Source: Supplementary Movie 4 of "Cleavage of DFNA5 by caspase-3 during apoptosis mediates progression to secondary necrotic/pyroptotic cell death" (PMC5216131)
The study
The authors work on DFNA5, a protein of the gasdermin family, and test whether and how it takes part in cell death set off by apoptotic triggers, using biochemistry, human cell lines and mouse macrophages.

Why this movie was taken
It compares bone marrow-derived macrophages from normal mice (DFNA5+/+, upper half) with macrophages from DFNA5 knockout mice (DFNA5-/-, lower half). Both were treated with etoposide (150 μM), a drug used to trigger apoptosis. The two halves are separate fields placed one above the other; this is the first of two representative fields. Images are from time-lapse confocal microscopy; the frames are greyscale transmitted-light views, with no fluorescent marker described. Recording began 90 min after adding etoposide, with one image every 2 min for a further 150 min (76 frames, about 90 to 240 min of treatment). There is no printed clock or label in the frames seen, and no scale is given.

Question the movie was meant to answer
How do the shape and surface of macrophages change over time after etoposide, and does this differ between cells with and without DFNA5?

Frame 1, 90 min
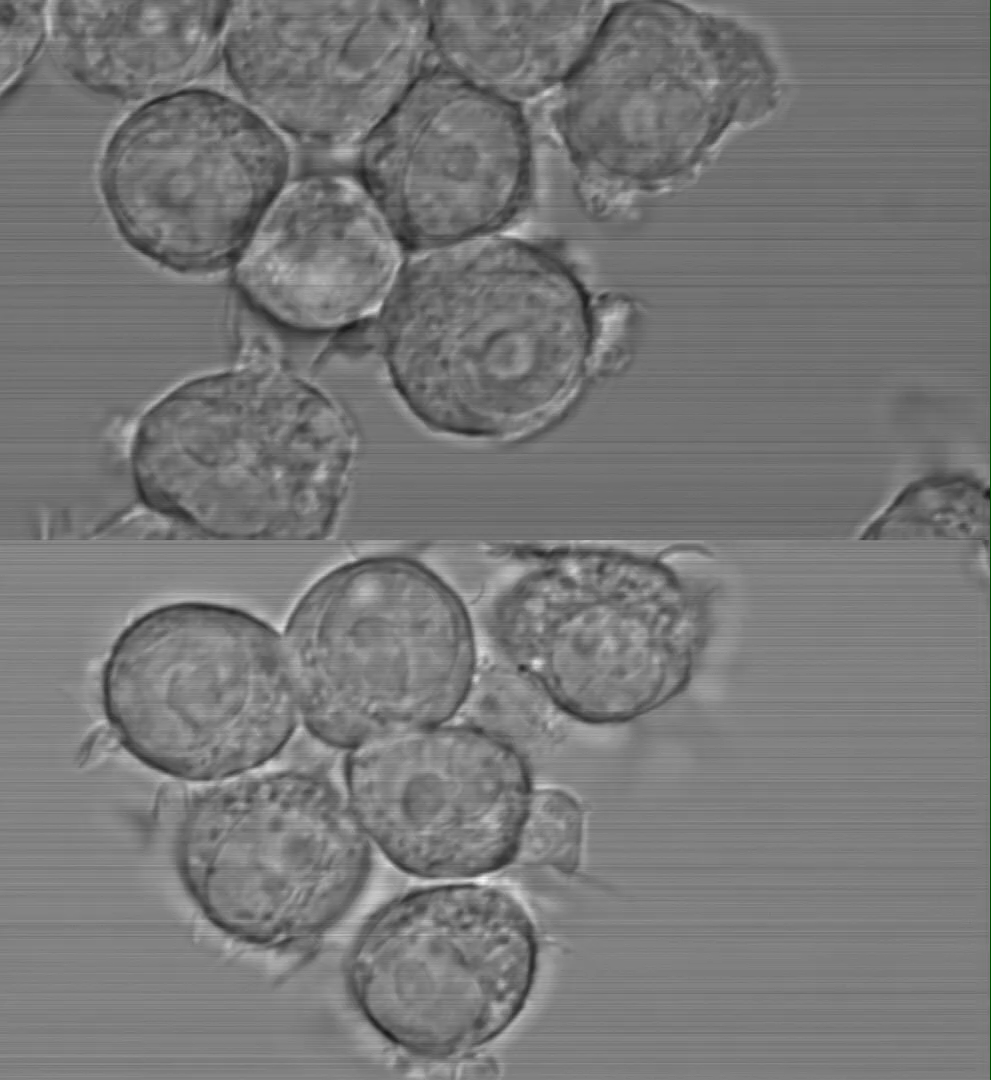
These bone marrow-derived macrophages, with DFNA5 above and without it below, have been exposed to etoposide for 90 minutes but still look intact. Etoposide traps topoisomerase II on cut DNA. In many cells, the resulting damage signals through mitochondria to activate caspase-3, whose proteolysis drives shrinkage, blebbing and nuclear collapse. Macrophages normally engulf such corpses, but an isolated dying cell can go on to lose its membrane barrier. In gasdermins such as GSDMD, cleavage frees an amino-terminal fragment that forms pores in the plasma membrane, letting ions and water in so the cell swells. The comparison asks whether DFNA5 acts similarly after an apoptotic trigger, or whether dying cells break down without it.

For now, most cells in both genotypes keep a smooth, continuous margin, granular cytoplasm and a large nucleus with visible nucleoli, so the chromatin has not visibly collapsed. Thin ruffles and fine processes at some edges suggest that the actin cortex still works. The rounded shape could reflect loose attachment or early stress. One small, refractile DFNA5+/+ cell may be shrinking or simply sit at another focal height. No clear blebbing or ballooning separates the genotypes yet, although caspases could already be active, since transmitted light cannot report them.

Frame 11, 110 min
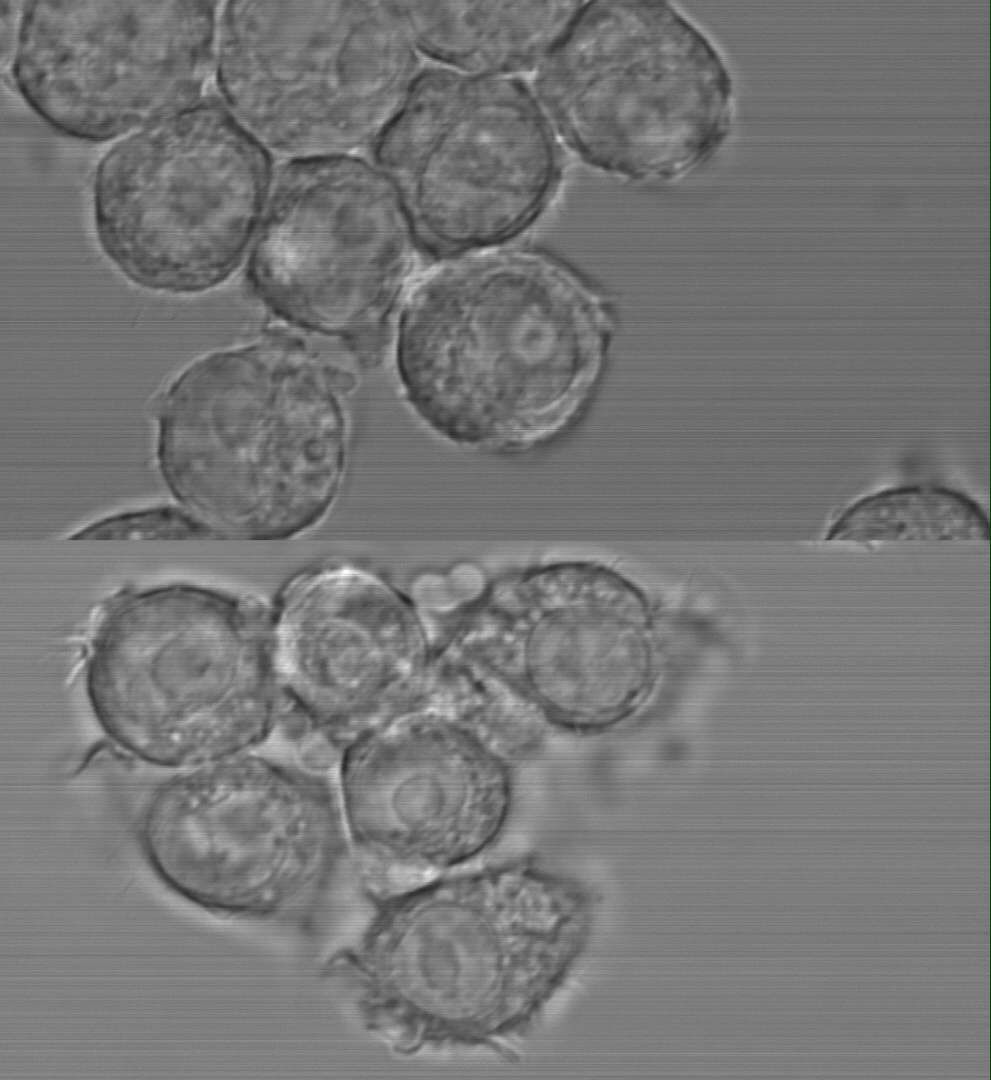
Most macrophages of both genotypes are still alive and working their actin cortex, extending and withdrawing ruffles and shifting against neighbours, which takes ATP and an intact membrane. The DFNA5+/+ cell at the cluster's edge has drawn in its broad ruffle and rounded up. Several DFNA5-/- cells, especially the lowest one, now carry more ruffles and spikes. The small refractile DFNA5+/+ cell has regained ordinary contrast and a broader outline, so it was probably contracted or out of focus at 90 min rather than shrinking irreversibly.

The clearest candidate for early apoptosis lacks DFNA5: the upper middle knockout cell gets smaller and more refractile, mainly after 100 min, while smooth round vesicles appear beside it. Caspase-activated actomyosin contraction could produce both, though a change in cell height could mimic shrinkage, and the vesicles' source is unclear. Its nucleolus remains visible, so the nucleus has not collapsed. No cell in either genotype has ballooned, so nothing yet suggests large membrane pores.

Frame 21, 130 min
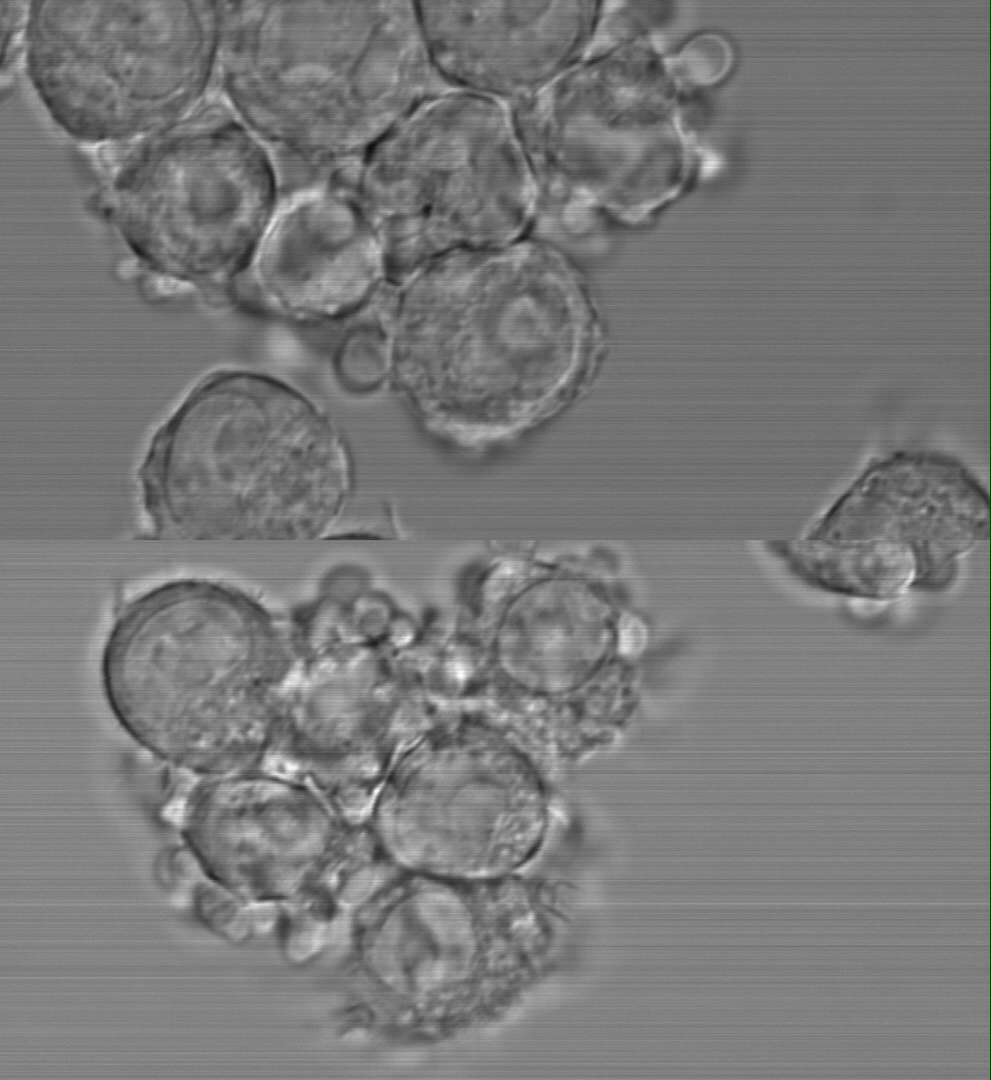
Macrophages of both genotypes are now entering apoptosis one by one, so this early phase does not require DFNA5. The suspected DFNA5-/- cell confirms the earlier reading: by 116 min its margin crumples, its nucleolus can no longer be made out, and vesicles cluster around it. Its lower-left neighbour contracts and blebs from about 120 min, and the upper-right one by 126 min. Among DFNA5+/+ cells, a central one shrinks within about 4 min, the outer one blebs from 114-116 min, and another is small and refractile by 130 min.

In other cells, caspase-3 cleaves ROCK1, and the resulting myosin contraction forces membrane off the cortex as blebs, which probably explains this. The abrupt, staggered onset fits each cell crossing its own mitochondrial threshold, while neighbours keep smooth margins and nucleoli.

The first DFNA5+/+ cell to shrink has partly broadened again, perhaps by flattening or early swelling, but no cell has ballooned.

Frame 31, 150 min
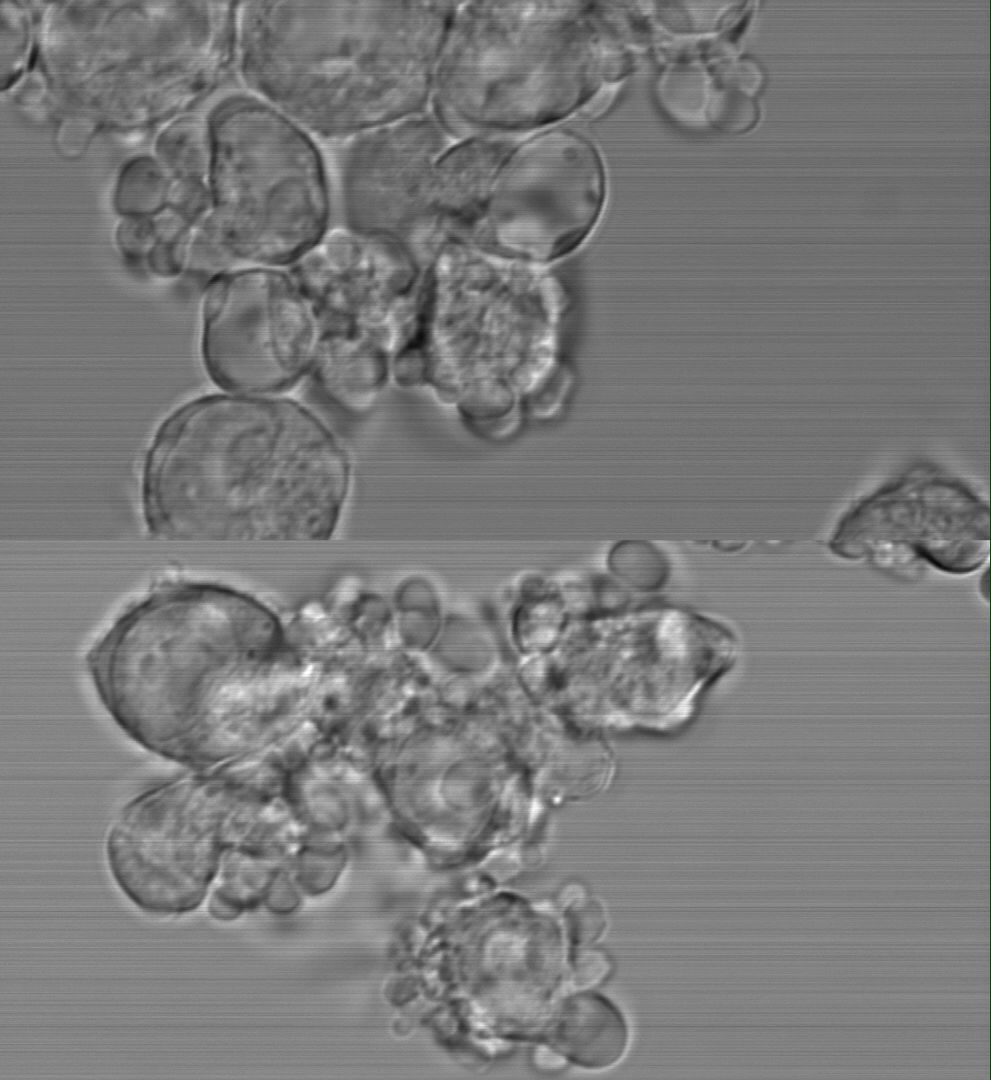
Apoptosis is spreading through both populations and moving from surface blebbing to dismantling of the cell body, still without DFNA5 being needed. Among DFNA5+/+ cells, the small refractile one breaks into a cluster of vesicles by about 134 min, which stays joined to one large, smooth, dark-margined lobe that probably belongs to the same cell. Its left neighbour contracts from about 130 min and piles up blebs by 144 min, and the large lower cell, smooth at 140 min, crumples by 146 min and is shrunken and granular at 150 min.

The lowest DFNA5-/- cell trades ruffles for blebs from about 140 min, yet its nucleolus stays visible through 146 min. Cortical contraction therefore precedes visible nuclear collapse there, probably through ROCK1-driven myosin.

The central DFNA5+/+ cell now bears a large, clear, smooth-walled lobe beside dense contents, so its earlier broadening was probably not simple flattening. This could be early water entry or one big bleb; the lower-left knockout cell also forms a smooth lobe, so it does not yet separate the genotypes.

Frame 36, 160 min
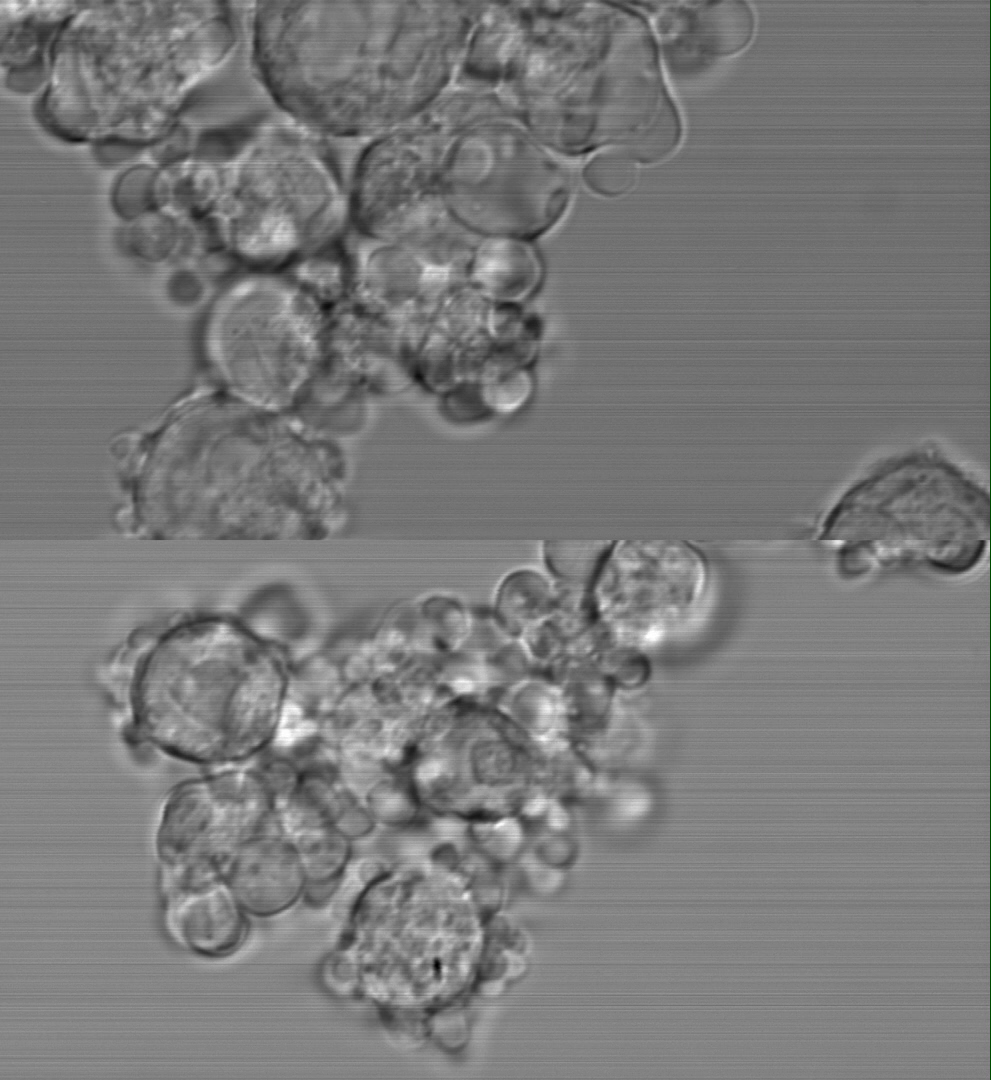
Apoptotic dismantling now reaches most visible macrophages, and both genotypes still go through it in the same way. Among DFNA5-/- cells, the upper-left one, smooth until about 152 min, roughens, blebs and shrinks markedly by 160 min. The lowest loses its visible nucleolus by 154-156 min, leaving a coarsely granular body, which fits nuclear breakdown following cortical contraction. The central cell contracts and is ringed by blebs but keeps its nucleolus, so it is probably at an earlier stage. The lower-left cell splits into several rounded lobes.

Among DFNA5+/+ cells, the crumpled lower cell condenses within 2-4 min and breaks into vesicles, while the large bottom-left cell buds small blebs only from about 158 min.

The central DFNA5+/+ cell's clear lobe has stayed about the same size, arguing against runaway water entry so far. The upper-right DFNA5+/+ cell pushes out a broad, smooth, thin-walled lobe at 158 min, possibly early swelling, but a large bleb would look the same. No cell has clearly ballooned.

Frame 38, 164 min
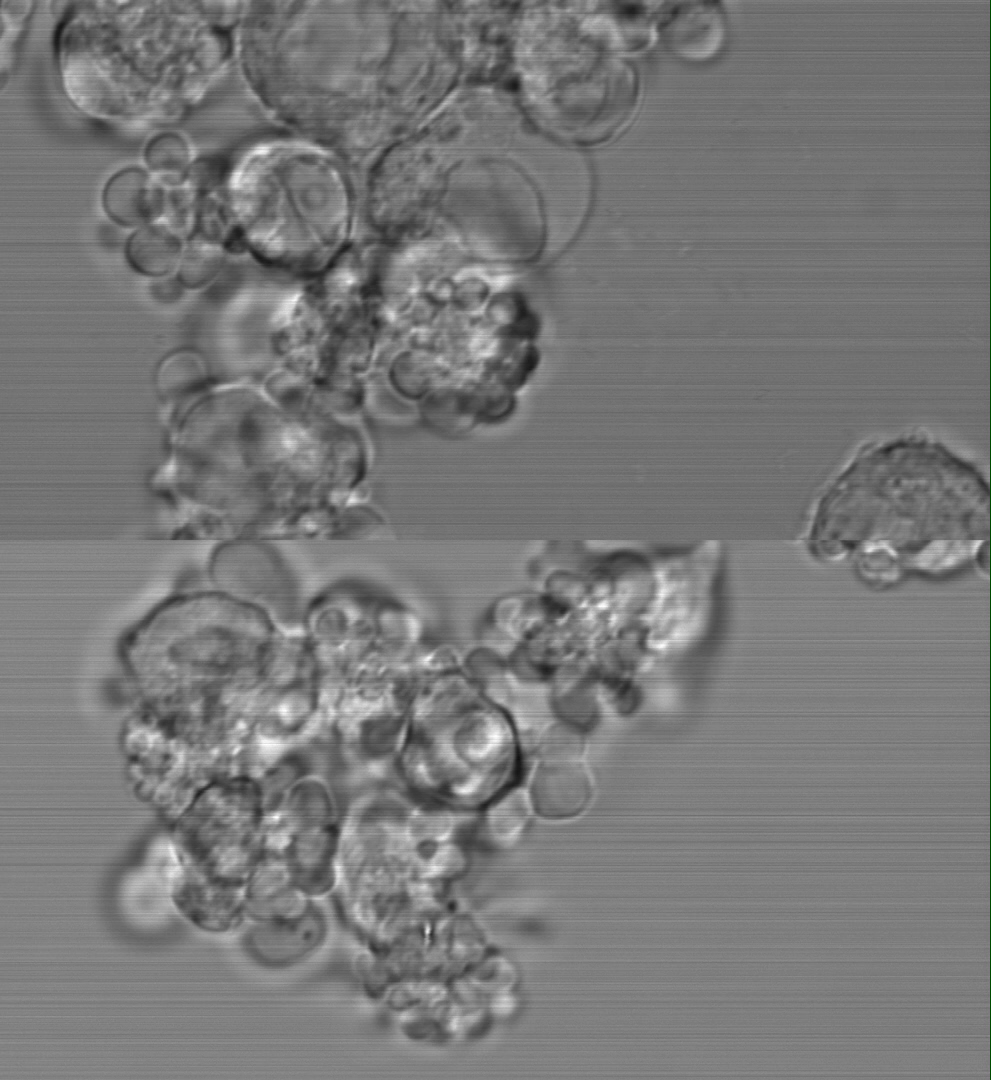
The central DFNA5+/+ macrophage is now the first convincing candidate for ballooning, probably as its plasma membrane barrier fails. Its clear lobe, still modest at 162 min, is joined by a much broader, thin-walled envelope at 164 min. The envelope's interior nearly matches the medium, while granular contents stay to one side. Such a fast expansion with so little contrast suggests that water entered and diluted the cytoplasm, as gasdermin-type pores would allow. A detached cortex with an unusually large bleb remains possible, and without a dye, permeability is not shown.

The upper-right DFNA5+/+ cell withdraws its broad lobe by 162 min, so that was more likely a reversible bleb than swelling.

DFNA5-/- cells keep fragmenting: the lowest elongates and breaks into lobes, and the central one stays compact with a round nuclear body. None forms a comparable balloon, but one cell cannot yet establish a genotype difference.

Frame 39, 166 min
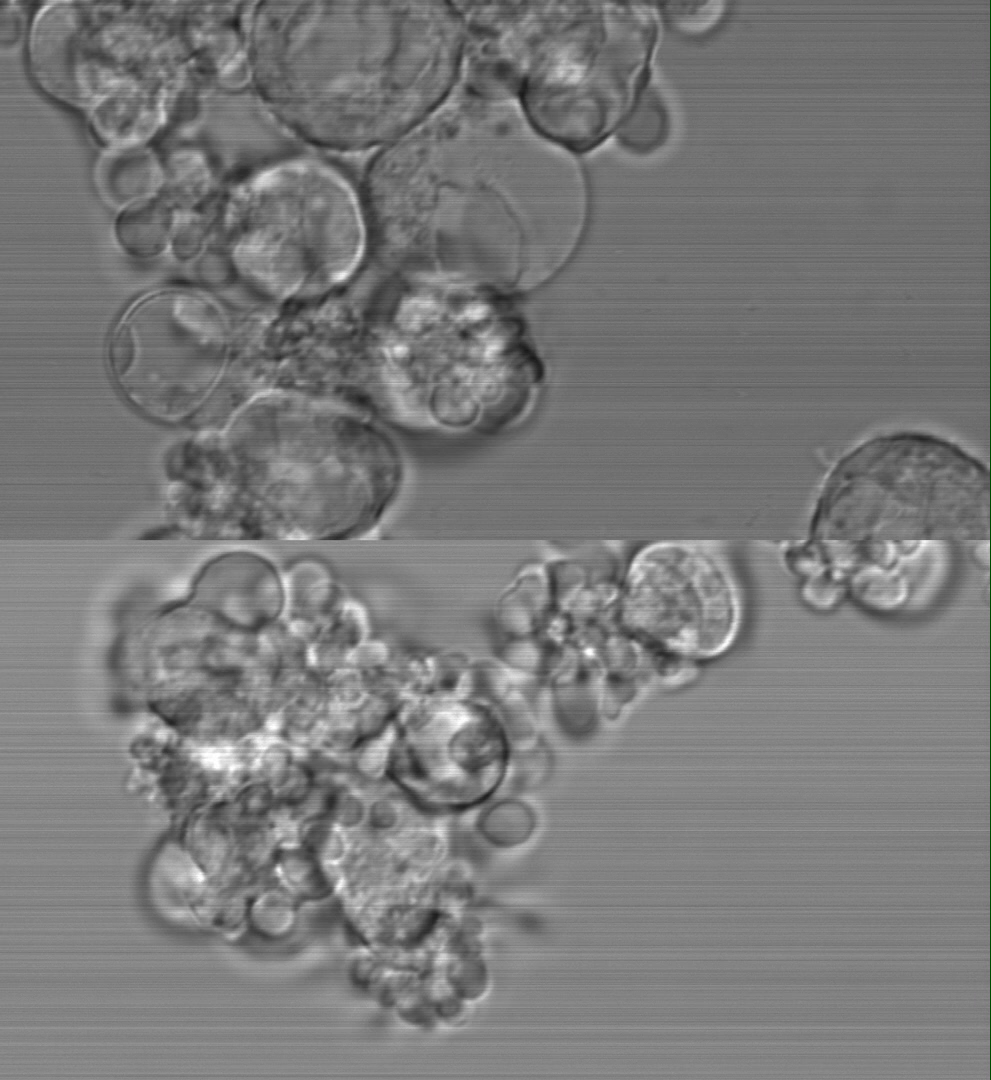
Membrane failure now looks likely in one DFNA5+/+ macrophage, while a second undergoes a different change. The central cell keeps its broad envelope instead of withdrawing it, and granules are scattered along the inside of a thin wall whose interior nearly matches the medium. This persistence favours a water-filled ghost over a passing bleb. Its size has barely changed since 164 min, so most of the swelling was fast and has probably slowed as the ion and osmotic gradients ran down.

The cell below and to the left, reduced to vesicles and a smooth lobe since 134 min, now shows a clear, double-walled sphere with a few dense bodies against its wall. That pattern fits a swollen nucleus with chromatin clumped at its envelope, filling the old lobe, although a distended bleb could look similar. A blurred bright patch lay there at 164 min, so the sphere may partly have come into focus rather than inflated within 2 min.

The DFNA5-/- cells still break into dense lobes and vesicles that keep their contrast, suggesting retained cytoplasm. Their upper-left cell is more fragmented, and the central one still has its round nuclear body. This hints at a genotype difference, but DFNA5-/- cells may simply balloon later.

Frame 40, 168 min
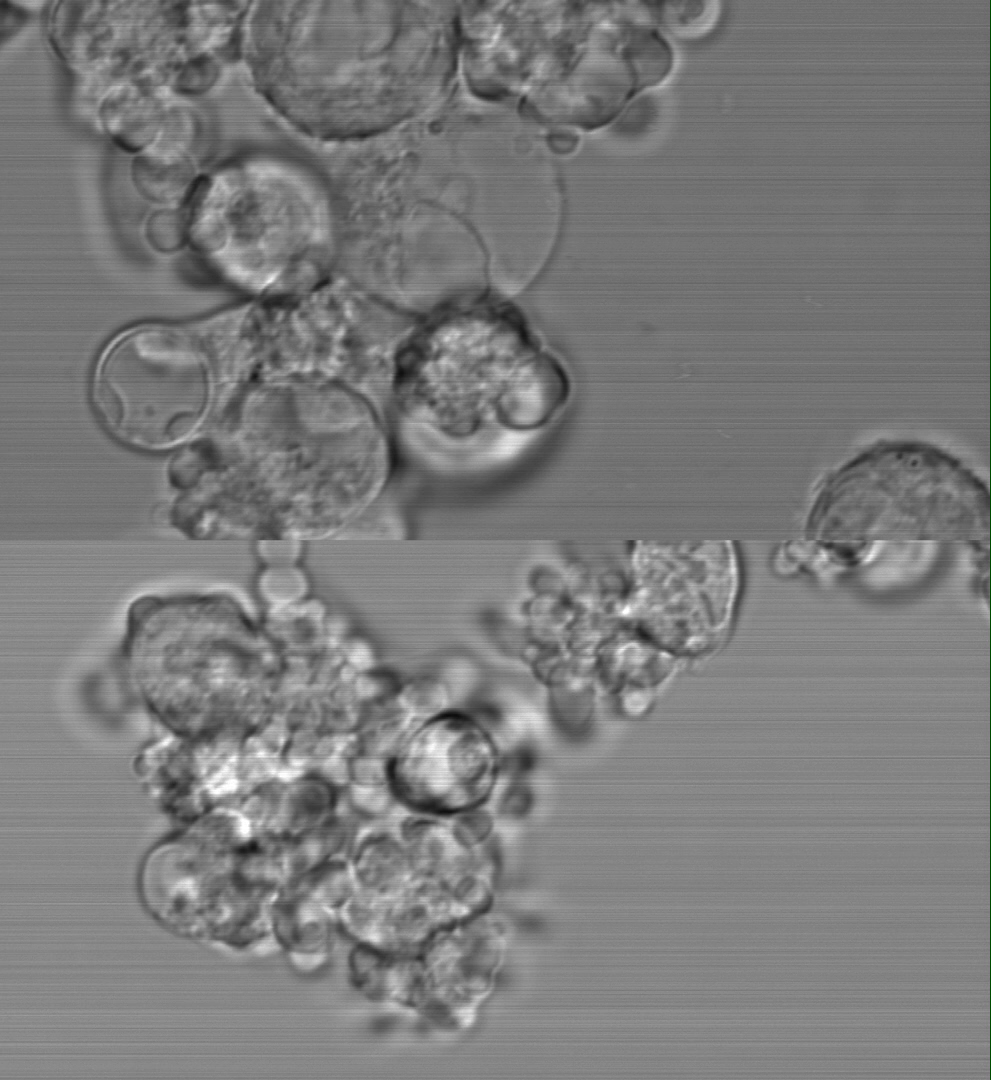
The central DFNA5+/+ macrophage behaves like a lysed ghost. Its broad envelope stays open at about the same size while its wall gets even fainter, as if the cytoplasm is leaking away or further diluted, though a focus shift could add to this. It has outlasted a typical bleb's extend-and-retract cycle, as expected if the membrane barrier is lost and the cortex can no longer pull it back.

The second DFNA5+/+ cell now looks different. Its clear sphere lies inside a thin outer membrane that runs on to the granular remnant, so the sphere is probably that cell's nucleus, swollen and with chromatin gathered into clumps at its edge. The outer margin is dark against the medium, so this cell probably still holds solute.

Other DFNA5+/+ cells lag: the upper-right one is crumpling into lobes, and the left neighbour of the central ghost remains dense and refractile.

The DFNA5-/- upper-left cell no longer shows its large smooth lobe and has a more compact outline, so it has probably retracted the lobe and can still contract. Its neighbours remain lobed and dense, and none has visibly ballooned.

